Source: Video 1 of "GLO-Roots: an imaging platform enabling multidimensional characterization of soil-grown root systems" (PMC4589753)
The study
The authors grow plants in thin, light-shielded, soil-filled vessels (rhizotrons, a 2-mm soil sheet between clear plastic plates), make the roots glow with luciferase, and use image analysis to measure root architecture and gene expression.

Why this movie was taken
It is a basic time series of one Arabidopsis thaliana plant (accession Col-0) in control conditions. The plant carries ProUBQ10:LUC2o, a constitutively expressed luciferase, so roots supplied with luciferin appear bright on the dark, non-luminescent soil. Single panel, greyscale, gravity pointing down. In the paper's standard method, two stacked cameras image the top and bottom halves, both faces of the rhizotron are photographed (usually 5-min exposures), and all views are merged into one image by maximum value. Daily series were taken around dawn. The printed label gives days after sowing (DAS), from 11 to 21; 11 frames, apparently one per day. No scale bar; each camera covers about 15 × 15 cm, so the full view is roughly 15 × 30 cm if uncropped.

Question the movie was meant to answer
What do the extent, shape and growth directions of a soil-grown root system look like from day to day over this period?

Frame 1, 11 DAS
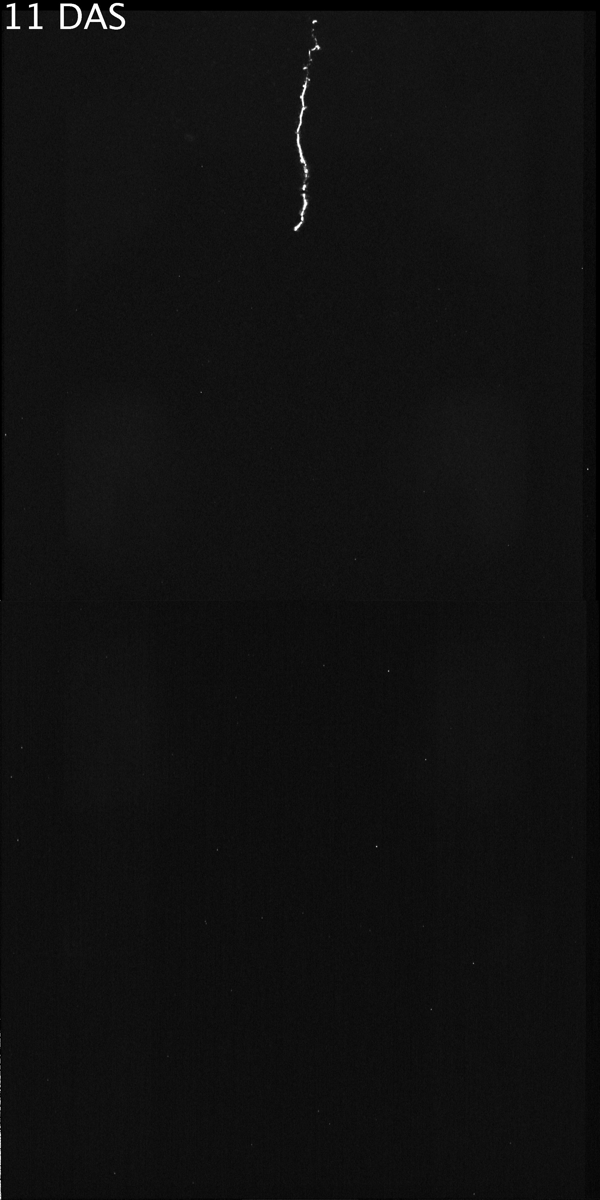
At 11 days after sowing, this Arabidopsis root system is essentially one primary root exploring soil it has barely begun to branch into. An Arabidopsis primary root lengthens at its tip: the meristem supplies cells, which then elongate behind it and push the tip forward. Columella cells in the cap sense gravity with sedimenting starch-filled plastids, and redistributed auxin bends the elongation zone back toward vertical. Farther back, auxin primes pericycle cells to found lateral roots, which emerge at an angle and widen the soil volume available for water and nutrients.

UBQ10-driven luciferase makes light where living root cells have luciferin, ATP and oxygen, so here it reports where root is rather than a regulated gene. The daily series will test how depth, branching and growth angle develop together.

The primary root now reaches about 5 cm down, if the view is uncropped, and is strongly gravitropic overall. Its gentle bends, and the slight sideways turn at the tip, probably record deflections around soil particles followed by gravity correction. No clear lateral extends from it, though a few side bulges of about 1 mm or less on its oldest part could be laterals just emerging. Its beaded, patchy luminescence probably reflects soil covering the root or uneven luciferin supply rather than dead segments.

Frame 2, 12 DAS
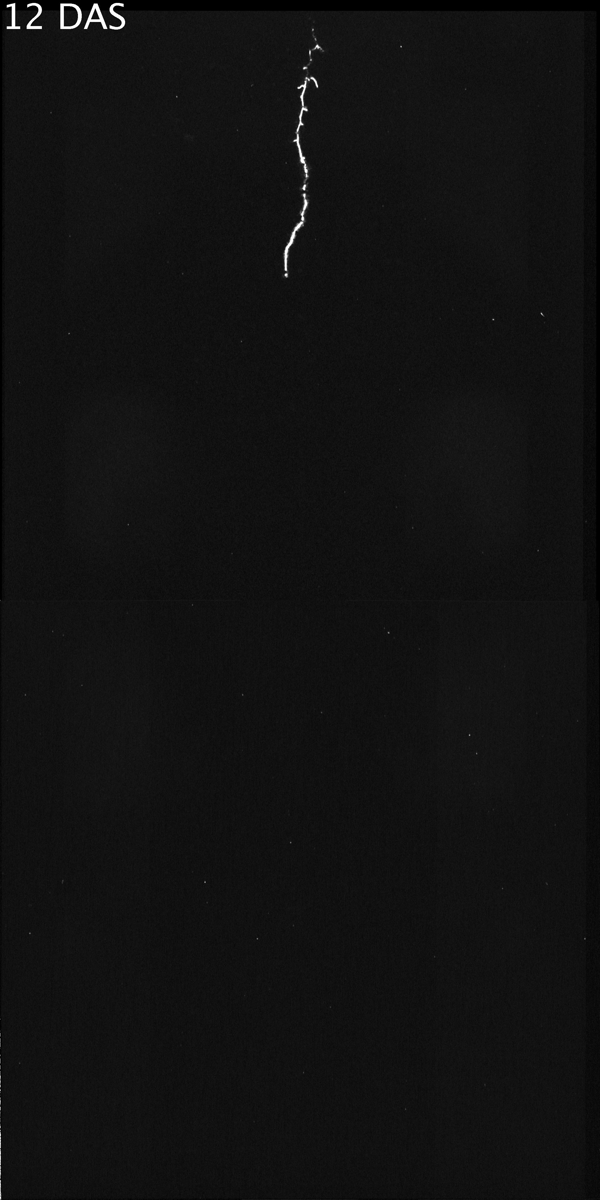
The root system now does two things at once: the primary root keeps deepening, and its older part begins to branch. The tip has advanced about 1.2 cm in a day (roughly 0.5 mm per hour, if the view is uncropped). It first continued along its sideways course, then turned back to near vertical. This fits the earlier idea of deflection followed by gravity correction, although the obstacle itself is not visible.

Short laterals now stand out from the upper half of the primary root. The longest is about 3 mm, leaving sideways and then curving downward, while the others are stubs on either side. The newest, lower half remains unbranched, as expected if pericycle founder cells need days to build a primordium and push through the overlying tissues; in Col-0 seedlings, laterals induced by a bend emerged after about 42 hours (PMC4506504). These laterals were therefore probably initiated before 11 DAS, and some arise exactly where tiny bulges already stood then.

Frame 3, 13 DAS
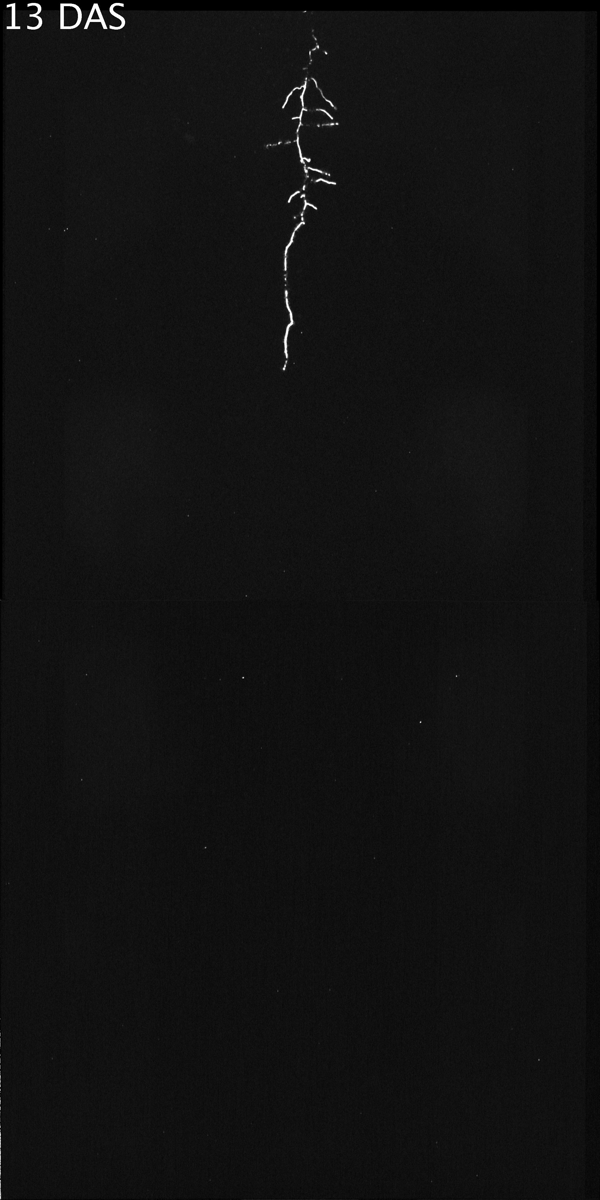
Root growth is now building depth and width together, and laterals already supply roughly 70% of the new length. The primary tip has advanced about 2.4 cm, if the view is uncropped. That is around 1 mm per hour and twice the previous day's gain, perhaps because more cells are elongating at once or the soil path is easier; a longer gap between images is also possible, since the branching front moved far too. On the way, the tip kinked sideways and returned toward vertical, again consistent with deflection and gravity correction.

Several upper laterals have lengthened from stubs to roughly 0.6–1 cm, so active tip growth now follows emergence. Others have appeared on both sides of a stretch that looked nearly unbranched at 12 DAS, carrying the branching front down about 1.5–2 cm and leaving about 4 cm behind the tip without visible laterals. That fits priming near the tip followed by delayed emergence.

Some laterals run almost horizontally, while others slope or curve downward. In Arabidopsis, young laterals typically respond to gravity more weakly than the primary, which spreads exploration outward; obstacles could also contribute here.

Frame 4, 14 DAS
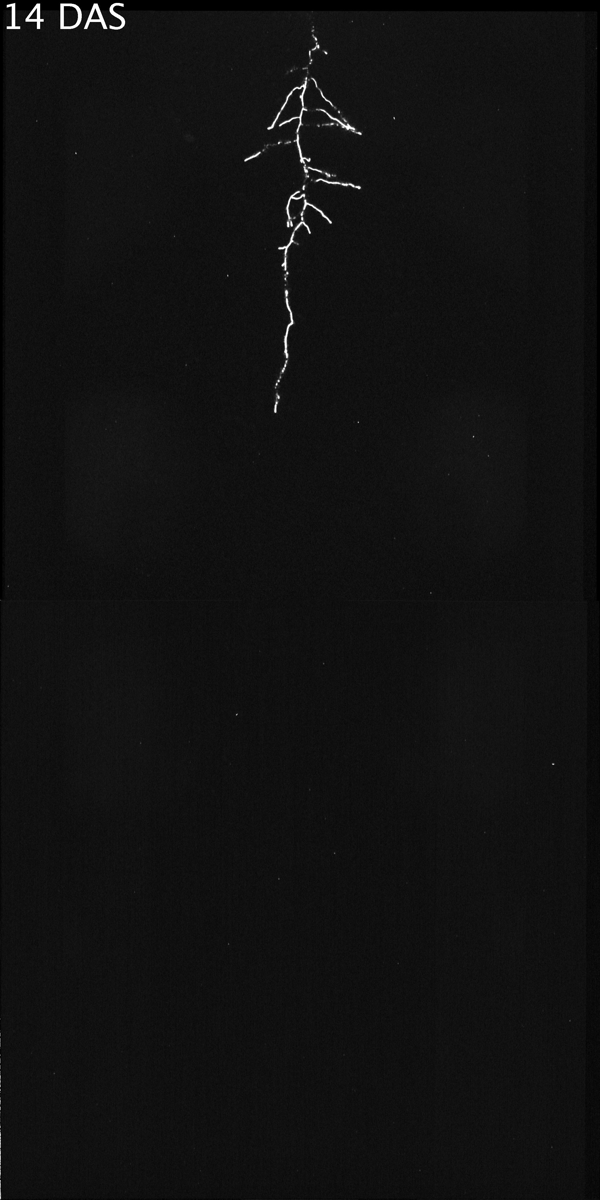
The root system now builds mostly outward: laterals together supply about four-fifths of the new length. The primary gained only about 1.1 cm, if the view is uncropped, so yesterday's 2.4 cm was not the start of a sustained acceleration. An easier soil path, a tip partly hidden at 12 DAS or a longer gap between those images could each have contributed. A hidden tip alone falls short, because the average over the two days to 13 DAS, about 1.75 cm per day, still exceeds today's gain.

Several upper laterals added roughly 0.5–0.7 cm each, over half the primary's pace, but a short hooked one and a near neighbour barely grew, so each lateral meristem seems to follow its own pace, perhaps set by local soil or carbon supply. New stubs have emerged about 1 cm below the previous lowest branches. The branching front has thus roughly matched the tip, keeping nearly 4 cm unbranched, as delayed emergence predicts.

Gravity response varies too: one left lateral has curved to near vertical and another, initially almost horizontal, has bent downward, while some right-hand ones remain shallow.

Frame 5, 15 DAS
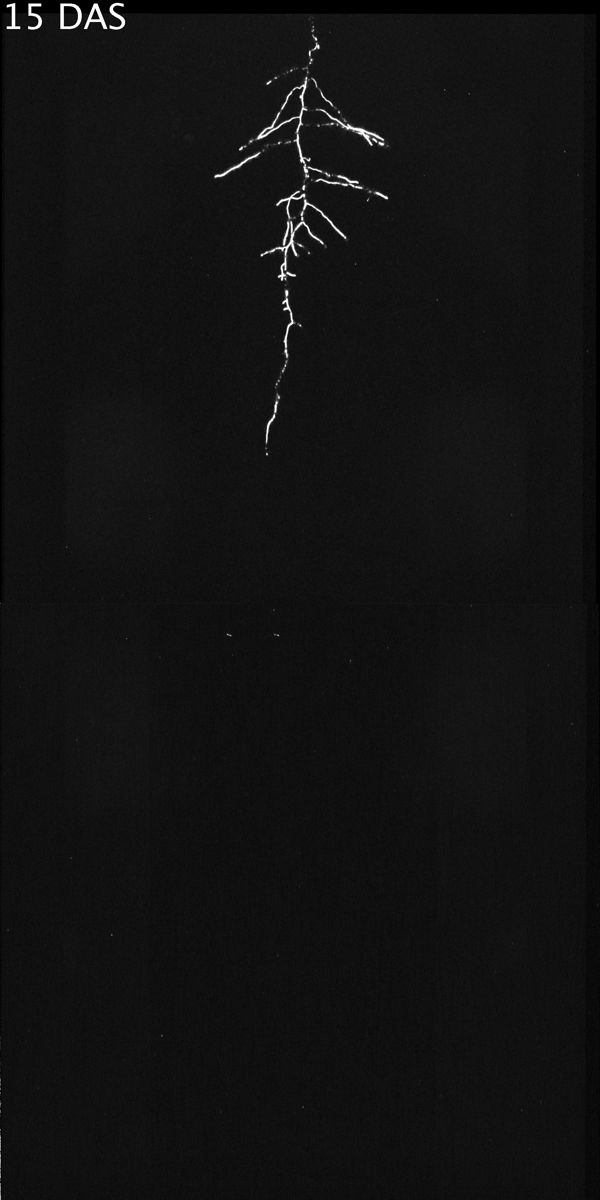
The root system keeps putting most new length into laterals: of roughly 8–9 cm gained, the primary made only about 1.1 cm, if the view is uncropped. For the primary, roughly 0.45 mm per hour looks like its usual pace and 13 DAS the exception. The fastest upper laterals added about 0.7–0.9 cm each, closing on the primary's rate, while the short hooked lateral again barely grew, probably because its meristem is arrested or obstructed.

New stubs extend the branching front about 1.5 cm, slightly more than the tip's advance, leaving about 3.3 cm unbranched. The lowest emerges on the outer side of the primary's earlier kink. In Arabidopsis seedlings, laterals form mainly on the convex side of bends, and bending affects where a lateral forms more than how many form (PMC4762386), so a past deflection may have placed this branch.

The long left lateral keeps its oblique downward slope, suggesting a maintained set-point angle, whereas two steep left laterals descend beside the primary, exploring little new soil sideways.

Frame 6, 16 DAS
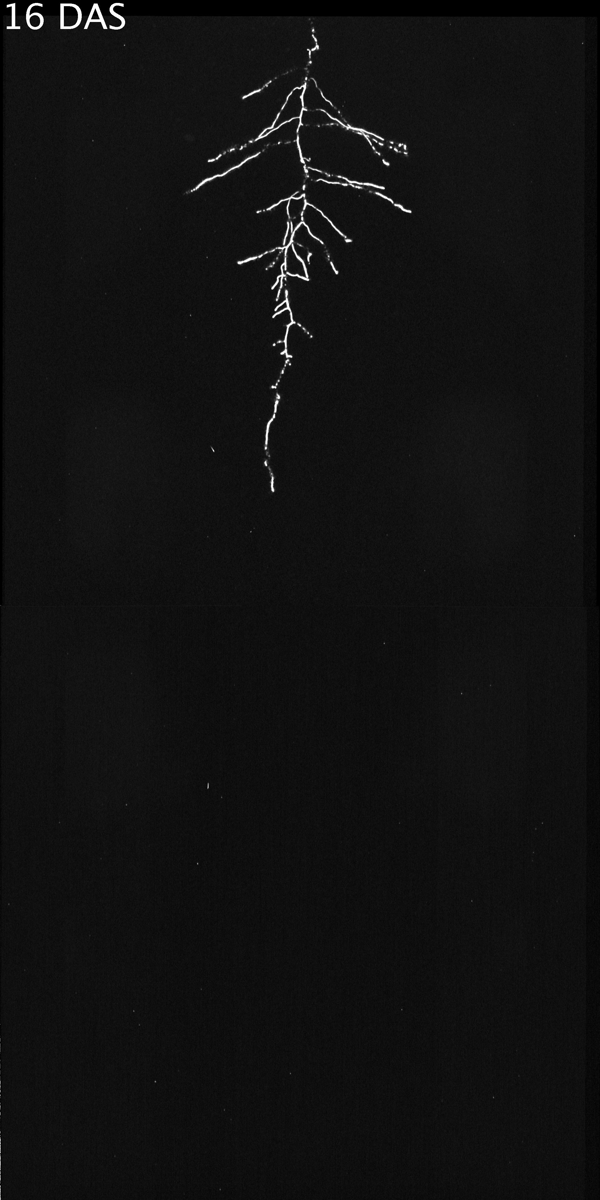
The root system is filling in its middle depths: laterals now emerge closer behind the primary tip. The primary advanced about 0.9 cm, if the view is uncropped, while new stubs carried the branching front down about 1.6 cm. The unbranched zone has shrunk from roughly 3.3 to 2.6 cm, but both lengths equal about 2.5 days of tip growth. That supports a fairly constant delay in branch development, with slower primary growth shortening the zone, rather than faster emergence.

The strongest upper laterals added 0.7–0.8 cm, close to the primary's rate, and the lateral at the kink gained about 0.4 cm, sloping downward. The short hooked lateral remains stalled. One vigorous right-hand lateral gained only 1–2 mm and its end turned sideways, probably deflected by an obstacle or hidden by soil.

The steep pair no longer simply tracks the primary, as noted earlier: one appears to cross to the right and the other slants left, exploring more soil sideways than expected.

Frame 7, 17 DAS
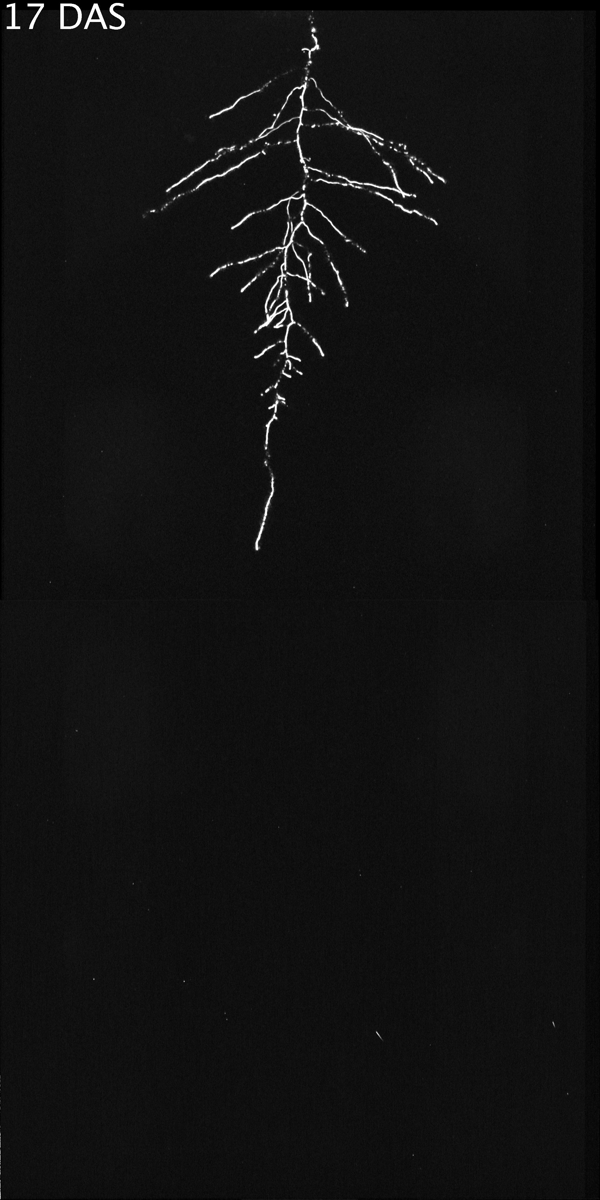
Root growth sped up across the plant: the primary gained about 1.5 cm (0.6 mm per hour, if the view is uncropped), up from 0.9 cm, while two upper-left laterals and one upper-right lateral gained about 1.2–1.3 cm. Because separate meristems quickened together, a shared cause is likelier than easier soil, probably more shoot carbon or better water supply, though an imaging interval longer than a day could contribute.

Stubs carried the branching front down only about 0.5–0.8 cm, so the unbranched zone widened to roughly 3.3 cm, still under three days of tip growth. This continues to favour a delay set by time rather than distance.

The kink lateral gained about 0.5 cm and steepened, suggesting stronger gravity response. The right-hand lateral that had turned sideways resumed sloping down, so its check was temporary; the short hooked one remains stalled. Two laterals that met right of the primary now extend past each other, so they cross rather than join. Specks along the upper-left laterals could be secondary branches, but are not resolved.

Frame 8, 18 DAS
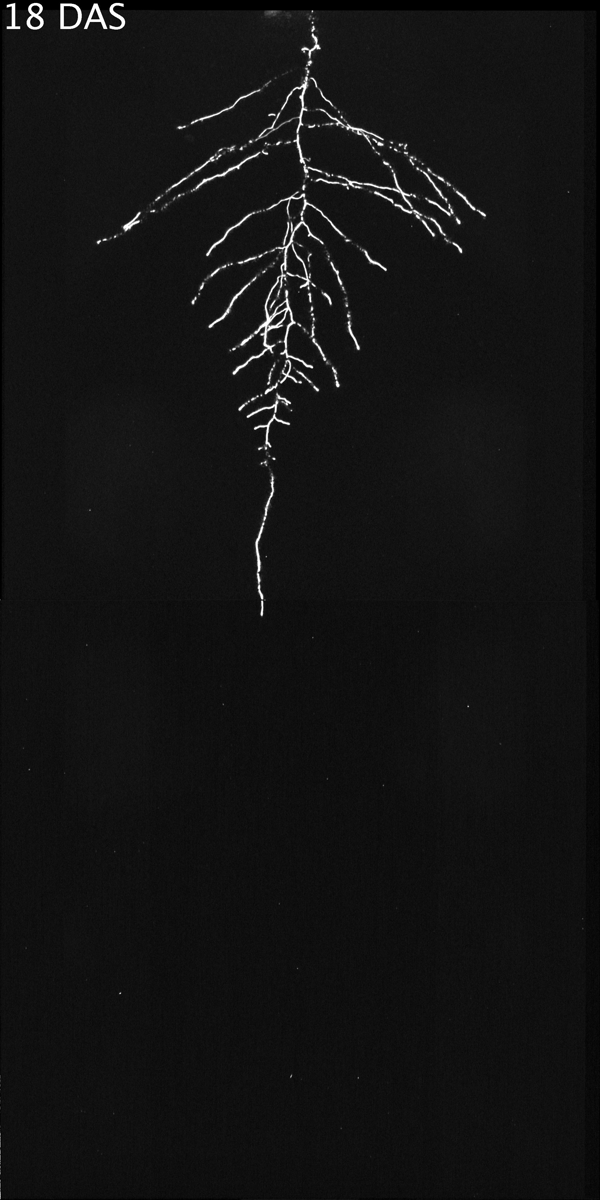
The root system is sustaining yesterday's faster growth, and laterals at many depths are now lengthening at once. The primary gained about 1.6 cm, if the view is uncropped, turning from its leftward slant to near vertical, and the fastest upper laterals added 1.2–1.4 cm. Two quick days in a row make a longer imaging interval a weaker explanation; rising shoot carbon supply remains plausible but unmeasured.

Yesterday's lower stubs have become laterals up to about 1 cm long, so their meristems are active. New stubs carried the branching front down only about 1 cm, leaving nearly 4 cm unbranched. The primary tip passed that level nearly three days ago, much as at 17 DAS, as a fixed developmental delay predicts.

The kink lateral gained about 0.8 cm, and several mid-depth laterals bent downward at their ends, consistent with stronger gravity response as laterals mature. The two long left laterals have converged, so they now share soil there. Small side stubs on several older laterals look like secondary branches; the hooked lateral remains stalled.

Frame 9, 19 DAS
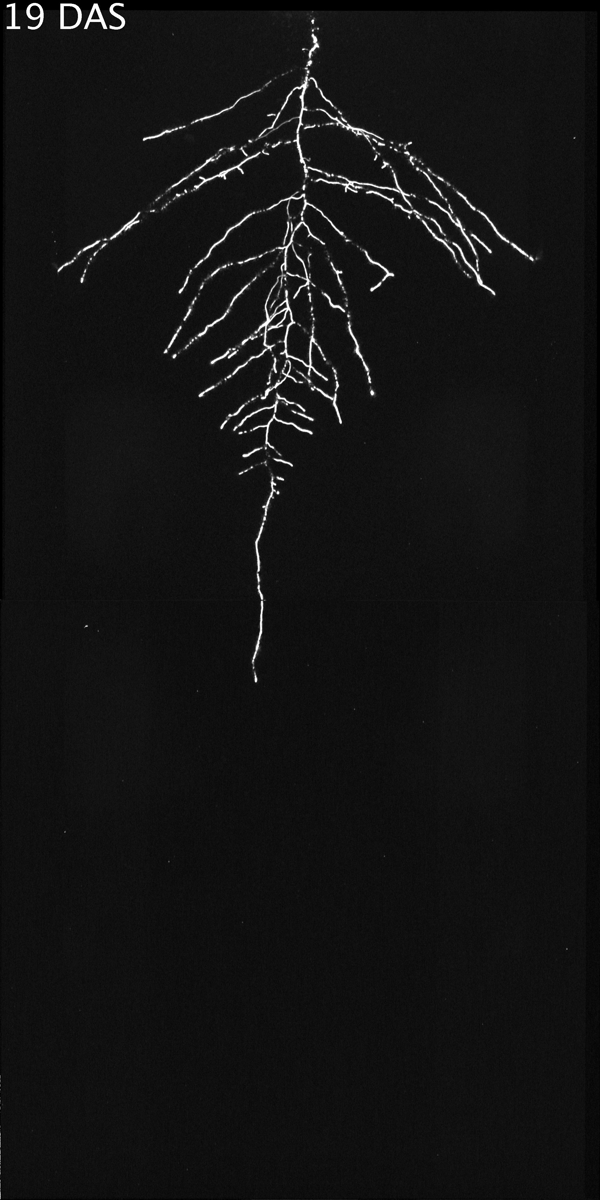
The root system is adding a third order of root: many old upper laterals now clearly bear side stubs, mostly up to about 2–3 mm long. This confirms the secondary branches suspected since 17 DAS. They sit on older lateral segments, well behind the tips, so laterals probably repeat the primary's program of priming followed by delayed emergence.

Fast growth continues for a third day. The primary gained about 1.6 cm, if the view is uncropped, and the fastest upper laterals 1.2–1.7 cm, so new branching has not visibly slowed existing tips. Stubs carried the branching front down about 0.8–1.1 cm, leaving roughly 4.5 cm unbranched, still under three days of tip growth. The outermost lateral on each side has probably just reached the vessel's edge: diffuse light spreads beyond its tip, as if scattered by the wall.

One right-hand lateral advanced slightly, then folded sharply back toward the primary; an obstacle is likely, though a branch replacing a checked tip is possible. The two left laterals that had converged have separated again, so that shared soil was temporary. The short hooked lateral remains stalled.

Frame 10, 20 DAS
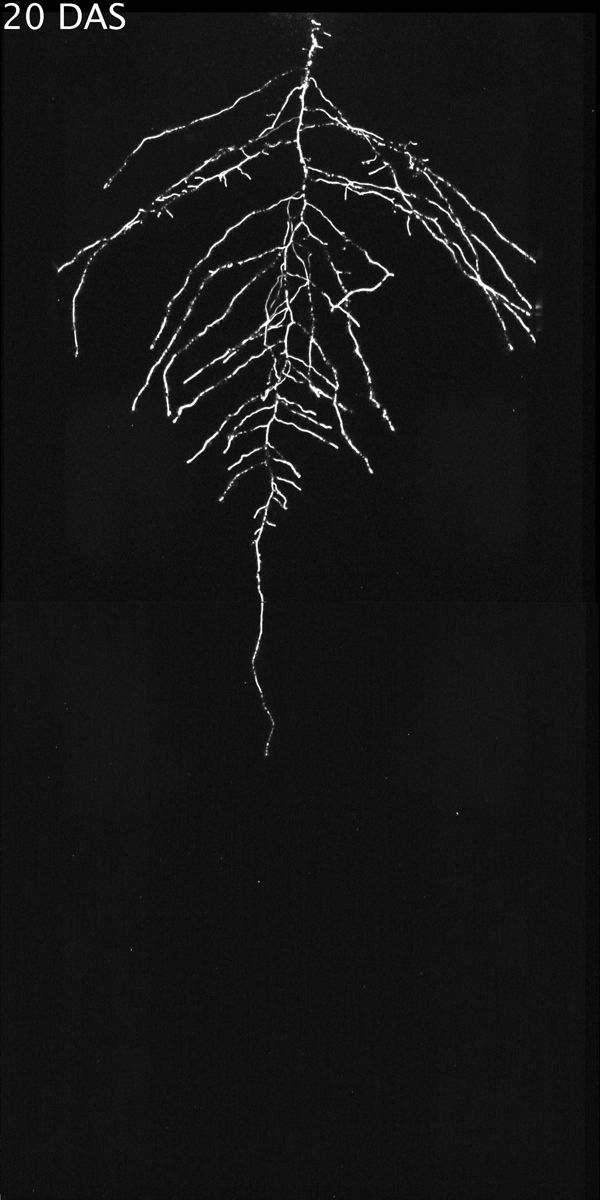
The root system is still speeding up, but its widest laterals have probably run out of vessel. The primary gained about 1.8–1.9 cm, if the view is uncropped, swerving sideways before its tip turned back down. One outermost lateral on each side shows no clear further advance, and three more right-hand laterals now end near the same outer limit, again with diffuse light just beyond their tips. Matching limits on both sides suggest side walls rather than exhausted meristems or lack of carbon.

Unblocked left laterals gained roughly 1.5–1.9 cm. The topmost steepened, and two others turned almost vertical, one far out and one deeper. New lateral growth as a whole now runs about 30° from vertical, against about 45° yesterday, consistent with stronger gravity response or local deflection. Younger deep laterals added up to about 1.2 cm, while secondary branches lengthened to roughly 3–5 mm.

The folded right-hand lateral kept growing inward, by about 1 cm, and crossed another lateral, so its new course persists; its origin remains unresolved. New stubs leave about 5.3 cm unbranched, where the primary tip passed about three days ago, again fitting a time-based branching delay.

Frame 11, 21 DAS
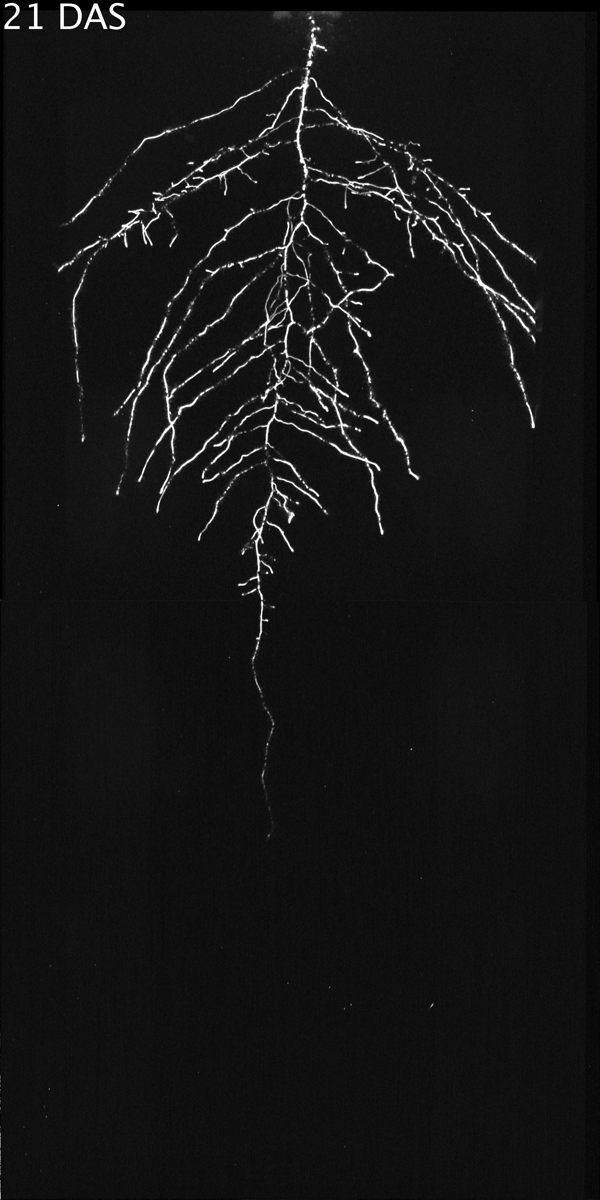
The root system ends the series at its fastest pace, still deepening, widening and branching together. The primary gained about 2.1 cm, if the view is uncropped, nearly straight down; its newest stretch glows weakly, probably from soil cover or limited luciferin, so the tip may be slightly deeper. Unblocked left laterals gained up to 2 cm, matching the primary, and new lateral growth now runs only about 20–25° from vertical.

New stubs carried the branching front down about 2 cm, leaving roughly 5.4 cm unbranched, still 2.5–3 days of primary growth.

The side-wall reading strengthens: a fast right-hand lateral and the topmost left one have reached the outer limits where their neighbours ended, and the right-hand arrival brought new diffuse light at the wall. Those neighbours look stationary, but could be growing hidden along the vessel edge.

Secondary branches on older laterals reached about 0.5–1 cm, many heading downward, filling soil between established roots. The folded lateral grew another 0.8–0.9 cm toward the primary and now meets another root. Several left laterals also cross, so exploration increasingly overlaps.

